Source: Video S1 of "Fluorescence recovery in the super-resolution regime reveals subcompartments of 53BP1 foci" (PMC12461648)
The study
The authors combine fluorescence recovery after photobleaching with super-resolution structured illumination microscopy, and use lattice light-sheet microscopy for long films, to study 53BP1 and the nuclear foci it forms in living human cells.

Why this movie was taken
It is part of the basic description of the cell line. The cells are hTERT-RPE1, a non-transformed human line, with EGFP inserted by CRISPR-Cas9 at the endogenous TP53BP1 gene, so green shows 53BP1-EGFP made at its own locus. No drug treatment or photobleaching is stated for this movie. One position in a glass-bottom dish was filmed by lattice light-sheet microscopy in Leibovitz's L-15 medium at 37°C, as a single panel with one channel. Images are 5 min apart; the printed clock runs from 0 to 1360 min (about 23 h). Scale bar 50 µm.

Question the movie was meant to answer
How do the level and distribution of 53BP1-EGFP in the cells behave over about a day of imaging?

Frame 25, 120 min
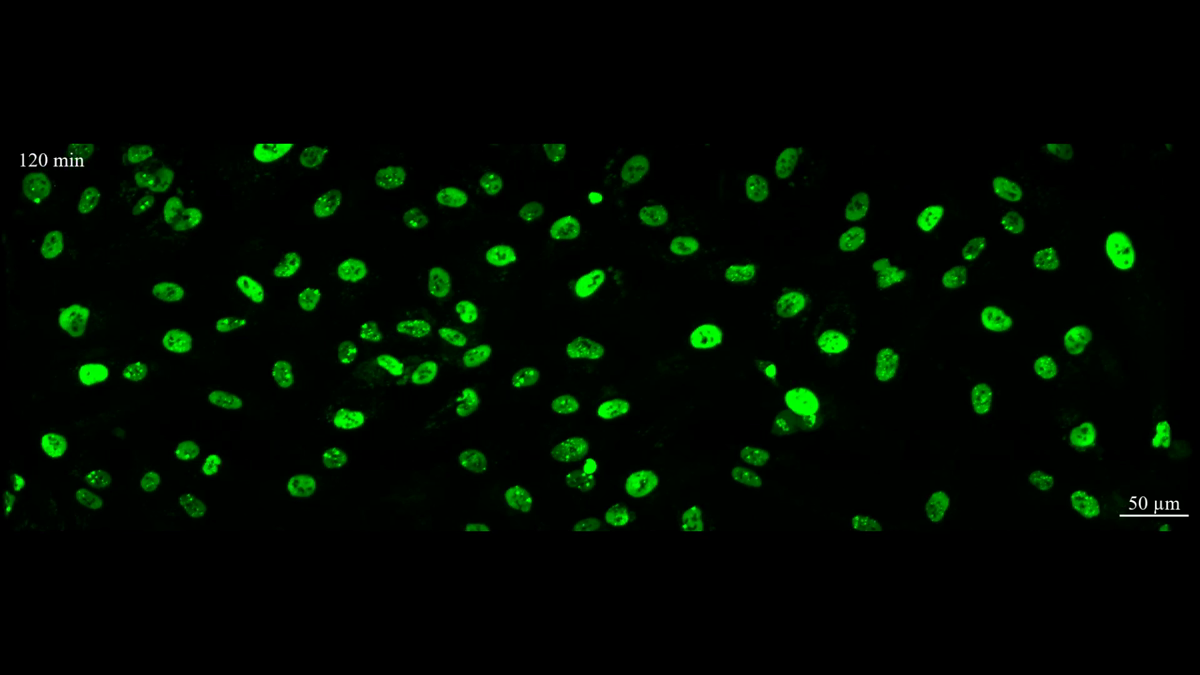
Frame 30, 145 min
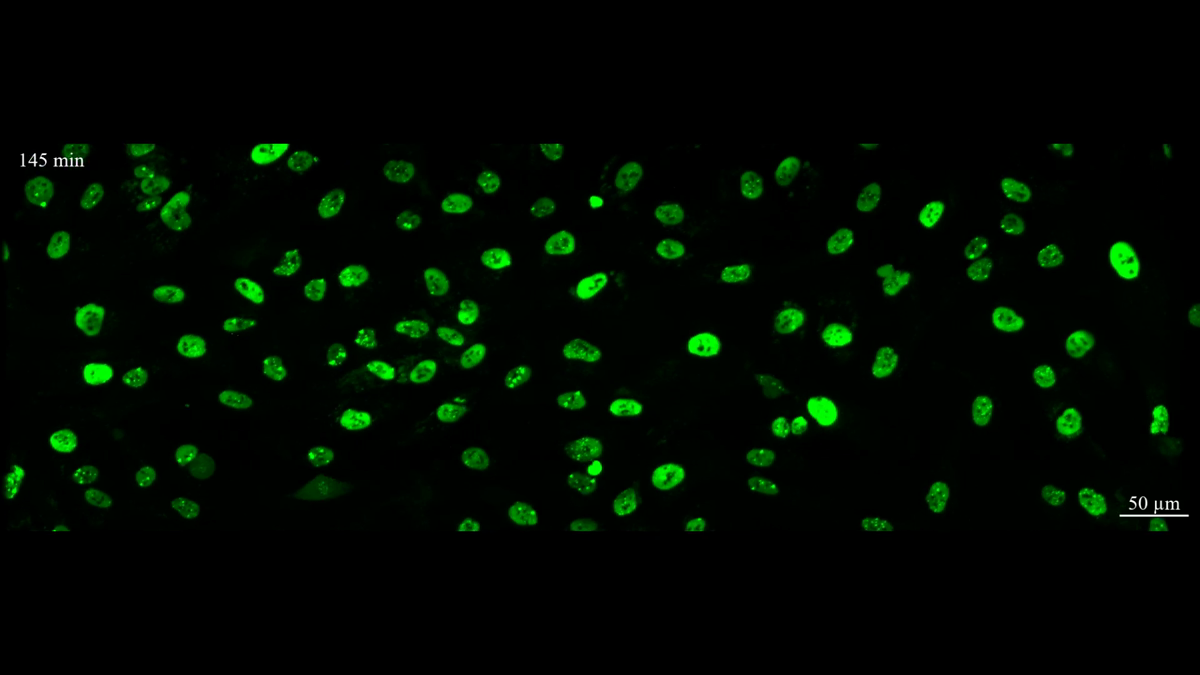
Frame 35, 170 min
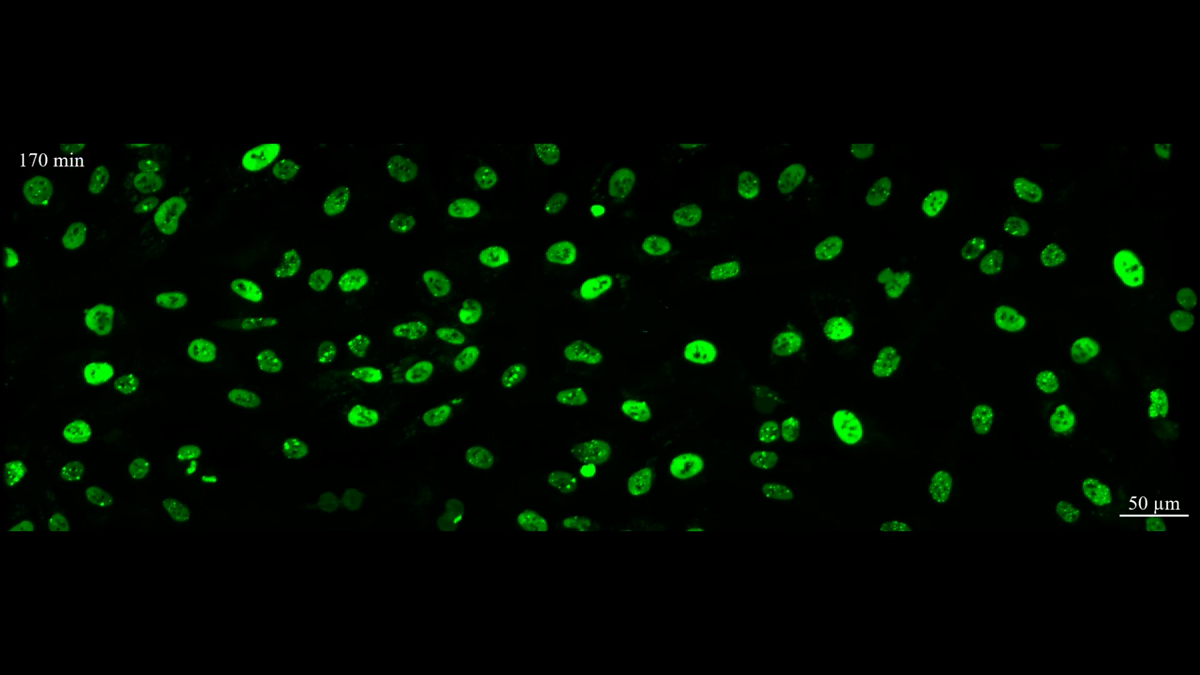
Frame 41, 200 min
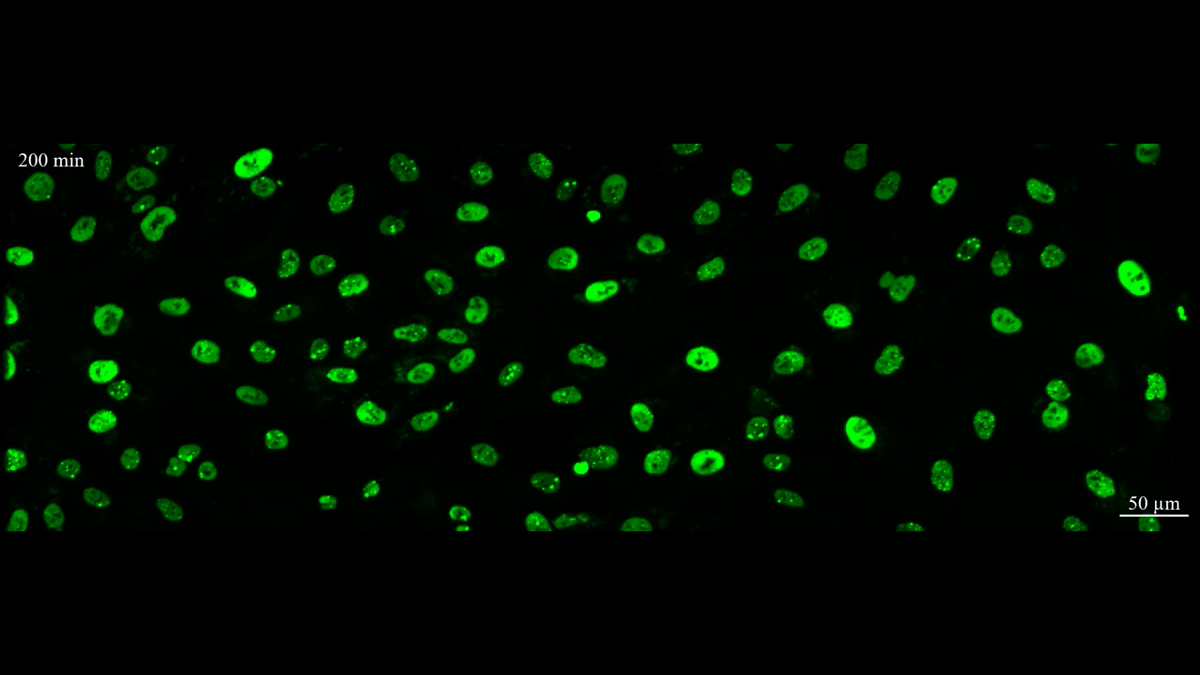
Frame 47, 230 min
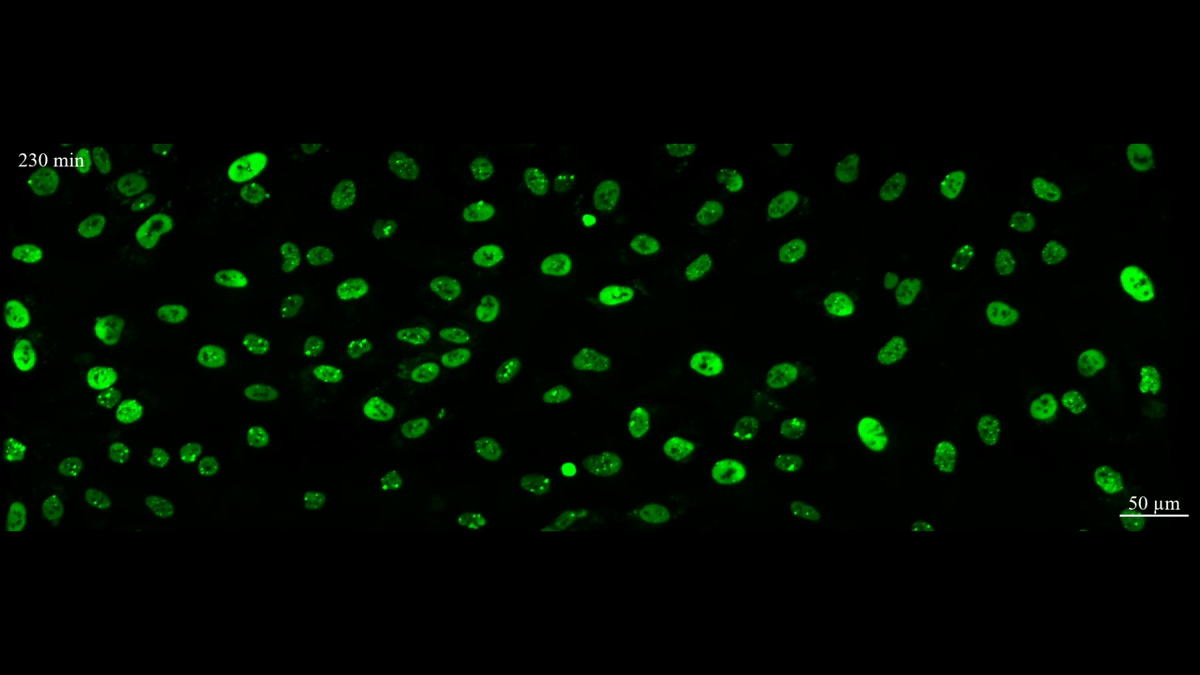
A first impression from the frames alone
Daughters of the one-hour mitosis seem to be the foci-rich neighbours of the ragged remnant; one keeps a polar focus cluster for about 15 h. The notes describe the daughters (120-170 min) and later the foci-rich neighbours of the ragged cell without joining them. In the close-ups they look continuous. The right-hand daughter keeps a bright group of foci at one end from about 145 min to at least 850 min, with weak foci still visible near 1085 min. It stays small and shows no division by 1360 min. G1 53BP1 bodies are known to dissolve in S phase, so this persistence suggests delayed or absent S-phase entry. Note 5 judged arrest less likely because mitosis lasted only about an hour, below the reported threshold. Persistent lesions, or mitotic time inherited across generations, could arrest the cell anyway.

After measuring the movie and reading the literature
One newborn cell keeps clustered damage marks 16 hours
After a slow one-hour division, one of two daughter cells keeps a bright group of DNA-repair protein spots at one end of its nucleus for about 16 hours, longer than any other newborn cell followed in this movie, but the slow division is not shown to be the cause and arrest cannot be tested.

What cannot be tested comes first: the movie has only 53BP1, so S-phase entry, arrest and the lesion are beyond it. The one available test of cause, a second slow mitosis, came out against the slow-mitosis reading.

What is seen is one cell. The mother beside the very large nucleus enters mitosis at about 50 min and furrows at 110 min, against 25-40 min for five other mitoses. Both daughters can be followed to the end, so the first reader joined the notes correctly. The right daughter carries 53BP1 at one end from the moment its nucleus refills. The group stays about 0.6 radius off centre and its focal fraction exceeds 0.05 without a break from 205 to 1145 min, 15.7 h. Its sister loses most foci by about 640 min. Between 2 and 15 h after birth the right daughter scores 0.110, its sister 0.041, fast-mitosis daughters at most 0.045, and the order holds at three thresholds. Such a cluster occurs in 1 of 13 followed daughters. The end coincides with strong bleaching.

Several measurements weaken the larger story. Weaker foci last 12-15 h in three fast-mitosis daughters. Among 93 nuclei of any age, 14 exceed 0.05 over frames 60-160, and at least two by eye rival the target's load, though spread over the nucleus and shorter-lived. A mitosis lasting 125-135 min produced daughters at only 0.045 and 0.024 later on. The nucleus is no smaller than controls, and none of the 13 daughters was seen to divide, so non-division over 20.7 h says little. Central nuclei lose about 90% of displayed signal, so light stress may contribute.

The mother does show a small off-centre 53BP1 group from frame 15 to 22, perhaps kinetochores of unaligned chromosomes. It could explain the delay, but it lies on the left daughter's side, so it does not explain the right daughter's cluster.

The source paper's Fig S1C, related to this video, shows one normal mitosis with early G1 bodies, not this cell. Fig S4 shows the same behaviour after aphidicolin: one sister keeping a peripheral body beyond 10 h, median near 2 h, 3 of 34 unresolved. Sister asymmetry of inherited lesions and impaired S-phase entry are established by lineage tracking (PMC12176655). What remains new is one long, one-ended example in an untreated cell: a case of a known kind.

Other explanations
(1) Chromosome mis-segregation or micronuclear fragments in the slow mitosis, leaving a damaged territory in TR: about 15%. For: slow mitosis, persistent off-centre group, one-ended territory. Against: that group sits on the left daughter's side; no micronucleus or bridge visible (saturated, no DNA marker); not repeated by M7.
(2) Light damage or slowed culture as main cause: about 12%, likely contributor to long foci in general. For: central nuclei fall 203 to 18 grey levels, edge nuclei 116 to 34; 7 of 12 abrupt dimming flags fall by frame 68 (incomplete screen); edge daughter M6b clears foci near frame 188 then regains them. Against: share of unsaturated nuclei with foci does not rise (0.53 frame 33, 0.26 end); present at birth.
(3) Mitotic-stopwatch arrest: about 5%. Does not require foci, should affect both sisters; threshold not re-checked here.
(4) Tracking or display artefact: under 3% for the cluster; the end time is affected by bleaching.

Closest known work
Nearest: PMC12461648 Fig S4 (opened): same line and microscope type, long-lived G1 body in one sister. Left as new: one untreated cell, with a multi-spot one-ended cluster strong for 15.7 h.
PMC12176655 (opened, passages): lineage tracking of endogenous 53BP1 with PCNA, RPE-1 included; inherited lesions, sister asymmetry, impaired S-phase entry; uses drugs or radiation and has S-phase markers.
PMC8035210 (opened, passages): 53BP1 bodies unresolved for days and proliferation block in multinucleated RPE1; here one nucleus.
PMC10307639 (opened, passages): micronuclear fragments inherited by one daughter as a 53BP1-recruiting territory; similar look, no supporting marker here.
PMC10702821, PMC4946878 (abstracts only): kinetochore 53BP1 and mitotic surveillance.

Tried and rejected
Slow mitosis as cause: M7 (125-135 min) daughters do not repeat it. Off-centre mitotic spots as the source of TR's cluster: wrong side. Small size and non-division as signs of arrest: controls equally small, 0 of 13 daughters seen to divide. Uniqueness of total focal load: other nuclei reach similar values over frames 60-160. Bridge or micronucleus: none visible, no DNA marker. Global light induction of foci: share of nuclei does not rise. Global overlap tracks fragmented the target and were not used for ranking. M2a and M2b identities are uncertain near a neighbour; M6a lost; M3b lost near frame 215; H3, H5, H6 tracks jump or overlap. First segmentation run gave nothing.

